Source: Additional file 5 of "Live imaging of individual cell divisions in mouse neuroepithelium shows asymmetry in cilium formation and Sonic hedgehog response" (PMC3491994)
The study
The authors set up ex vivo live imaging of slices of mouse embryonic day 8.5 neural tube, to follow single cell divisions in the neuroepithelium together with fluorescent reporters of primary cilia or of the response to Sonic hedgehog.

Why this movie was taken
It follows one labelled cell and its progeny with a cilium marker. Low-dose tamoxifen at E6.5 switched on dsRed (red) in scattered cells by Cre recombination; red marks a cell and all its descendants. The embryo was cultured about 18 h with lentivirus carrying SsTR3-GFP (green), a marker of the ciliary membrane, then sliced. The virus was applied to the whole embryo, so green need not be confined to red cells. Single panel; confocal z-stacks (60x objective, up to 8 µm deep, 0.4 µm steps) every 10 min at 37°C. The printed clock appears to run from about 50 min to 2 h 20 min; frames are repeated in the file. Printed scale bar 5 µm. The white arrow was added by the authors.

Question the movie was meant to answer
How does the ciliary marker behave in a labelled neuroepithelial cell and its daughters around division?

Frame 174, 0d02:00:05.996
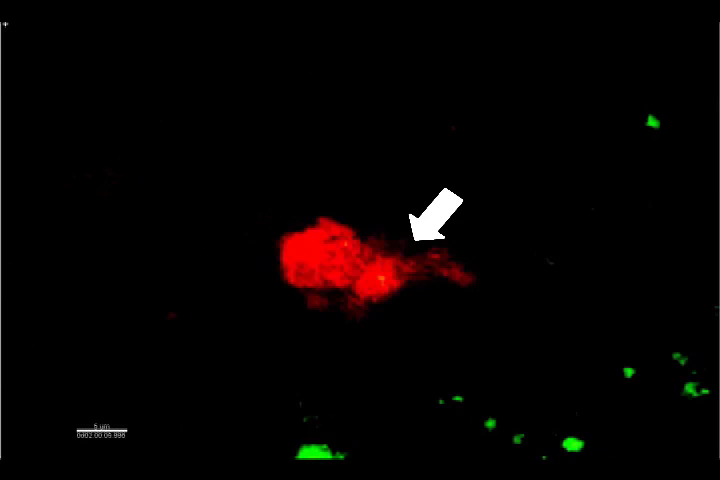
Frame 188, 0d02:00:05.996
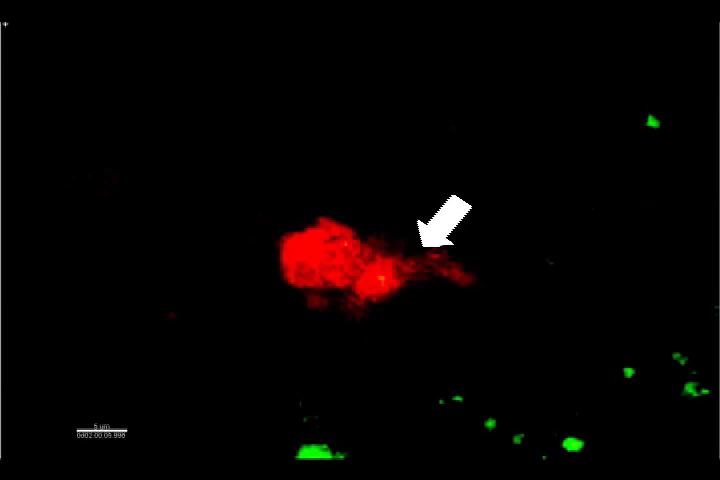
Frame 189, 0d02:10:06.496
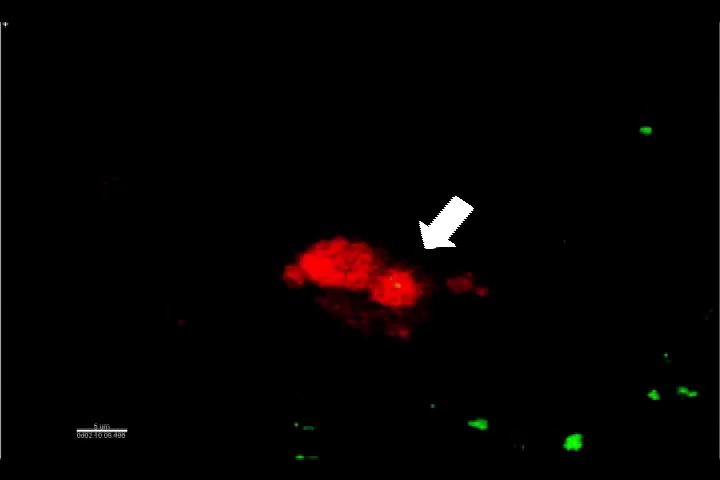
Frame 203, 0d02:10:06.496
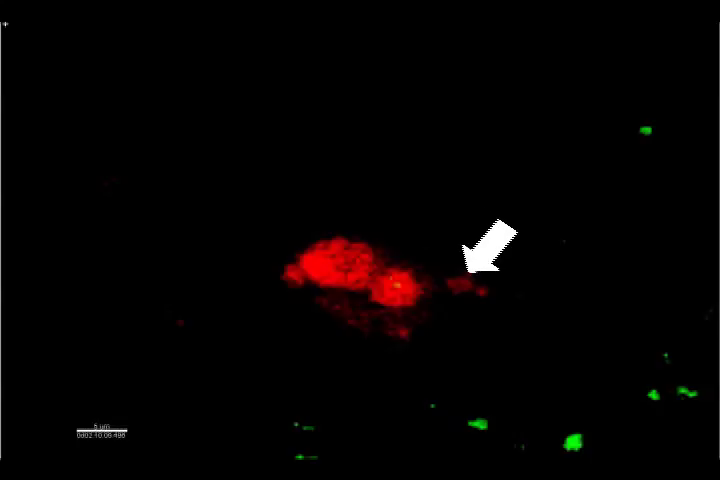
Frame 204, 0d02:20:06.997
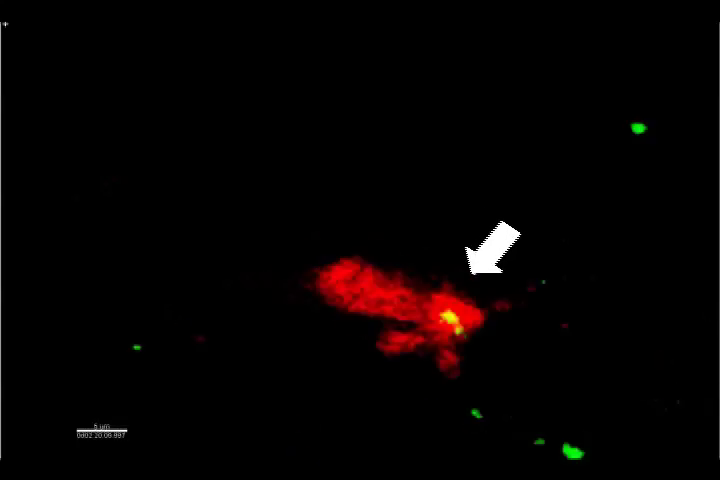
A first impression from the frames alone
A tiny SsTR3-GFP speck marks the smaller lobe before the bright focus appears there. Frames: a speck sits over the smaller lobe at 2:00 and moves with it at 2:10; at 2:20 the bright focus lies over the same lobe. Established knowledge: a ciliary membrane remnant kept at the mother centriole has been reported to speed regrowth in neural progenitors. Inference: the speck may be such a seed, marking the future ciliated cell at least 10-20 min ahead. The jump in signal is very large for one 10 min interval, so rapid receptor delivery or an out-of-plane cilium seen first as a faint end would also fit.

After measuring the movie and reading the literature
Faint green speck seen before daughter cell's cilium
In the one dividing mouse neural-tube cell filmed here, a faint dot of a cilium-membrane marker lies over the smaller daughter 10-20 minutes before a bright cilium-like spot appears there, but the other daughter also has a dot once and similar dots come and go before division, so whether it seeds the new cilium is untested.

The tests that would show a seed (a centriole marker, tracing of old-cilium protein, single planes, faster sampling) cannot be run on this movie, and the one continuity test that could be run came out against inheritance. What follows concerns one dividing cell.

When a neuroepithelial cell divides, its cilium is lost and each daughter must make another. The claim is that a faint SsTR3-GFP speck in the smaller daughter foreshadows, and may seed, the new cilium.

The speck is there, at 2 of 2 timepoints before the focus. At 2:00 its peak is 91 where green is otherwise near zero; at 2:10 it is 98, with a weaker neighbour; at 2:20 a saturated focus at least 20 times stronger lies over the same lobe. It is not red leaking into green. Aligning the red cell brings the 2:10 dot within about 1.5 um of the focus; about 11% of cell pixels, and perhaps a third of the lobe, would do so by chance.

What fails is specificity. The larger daughter also has a dot at 2:00. Secondary dots occur at 5 of 12 earlier timepoints; one rises tenfold and disappears, and none leaves a lasting focus. The main focus vanishes at 0:30 and is back at 0:40, although other spots were absent then too, so that may be a whole-stack dropout. The 1:50 bright foci, aligned to 2:00, miss the specks by 3.6-6.8 um. In cultured IMCD3 cells an intermittent dim dot brightens over hours: dim before bright, as the claim predicts, but not in one step.

I cannot choose firmly between an unrelated or projected punctum (42%), partial sampling of a cilium (40%) and a true precursor (18%). Against partial sampling, many outside spots stay visible at 2:00-2:10.

The paper reports only that one daughter shows GFP first. Its Figure 6A-E appears to show the same cell flipped; 6D has a faint unmarked spot in the smaller lobe and 6E still has the focus there. Panel 6B shows no green where the movie has two bright foci, which suggests that display or view matters. Figures 6 and 7 were opened.

The nearest paper opened, a review, describes a centrosome-associated membrane remnant that speeds cilium return in one progenitor daughter; a retained Arl13b particle that elongates has been filmed in newborn chick neurons. What is left as new is one unproven instance. The speck is seen; its identity, cause and predictive value are untested.

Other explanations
1. Inherited membrane remnant or early ciliary vesicle (18%). For: position; precedent; S1 also shows dim before bright. Against: a dot in both daughters at 2:00; a 20x jump in one step; no continuity with the 1:50 foci; no centriole marker.
2. Partly sampled cilium or display effect (40%). For: blink-out at 0:30; spots present at one timepoint only, (290,406) at 1:00 and (135,161) at 1:10; Figure 6B lacks green that the movie shows. Against: the spot near (650,125) stays visible from 1:40 to 2:20; 11-13 outside spots remain at 2:00-2:10; the speck is dim twice running; the 0:30 loss may be whole-stack.
3. Unrelated endosomal or secretory SsTR3 punctum, or a neighbour's structure projected over the lobe (42%). For: secondary dots at 5 of 12 timepoints before 2:00; green is not confined to red cells. Against: lobe and position agree, though chance is up to about one third within the lobe.
4. Codec, noise or red bleed-through (<5%). Against: peak 91-98 over a median of 0; over bright red at 1:50 green reaches p99 7 and maximum 26.

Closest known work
Nearest opened: PMC8566538 (opened), a review describing Paridaen et al. 2013 (original not found in the searches, not opened): a ciliary membrane remnant kept at the older mother centriole goes to one daughter, which re-forms its cilium earlier. Same: the idea, in neural progenitors. Different: here one E8.5 cell, SsTR3, no centriole marker.
PMC7252506 (opened): in chick neural tube a retained Arl13b particle elongates into a cilium (39 of 46 cells). Different: apical abscission of newborn neurons, not division.
PMC3491994 (source, opened): asynchronous SsTR3-GFP, no speck described.
PMC6419537 (abstract only): synchronised SSTR3 traffic to cilia in MDCK cells.
Left as new: only one unproven instance with a different marker and stage.

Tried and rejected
- Red bleed-through or codec noise: rejected.
- Speck as the dimmed remains of a 1:50 bright focus: misses by 36 and 68 px (3.6-6.8 um); not supported, though division deforms the cell.
- Speck as a continuation of the 1:40 secondary dot: none detected at 1:50.
- Whole-stack green loss at 2:00-2:10: rejected, 11-13 outside spots remain. At 0:30 it is not excluded.
- Clean repeat in S1: only an intermittent, slow dim-to-bright rise in another cell type.
- Flat left edge of the large lobe at 2:00 (30 of 100 rows): cause unresolved.

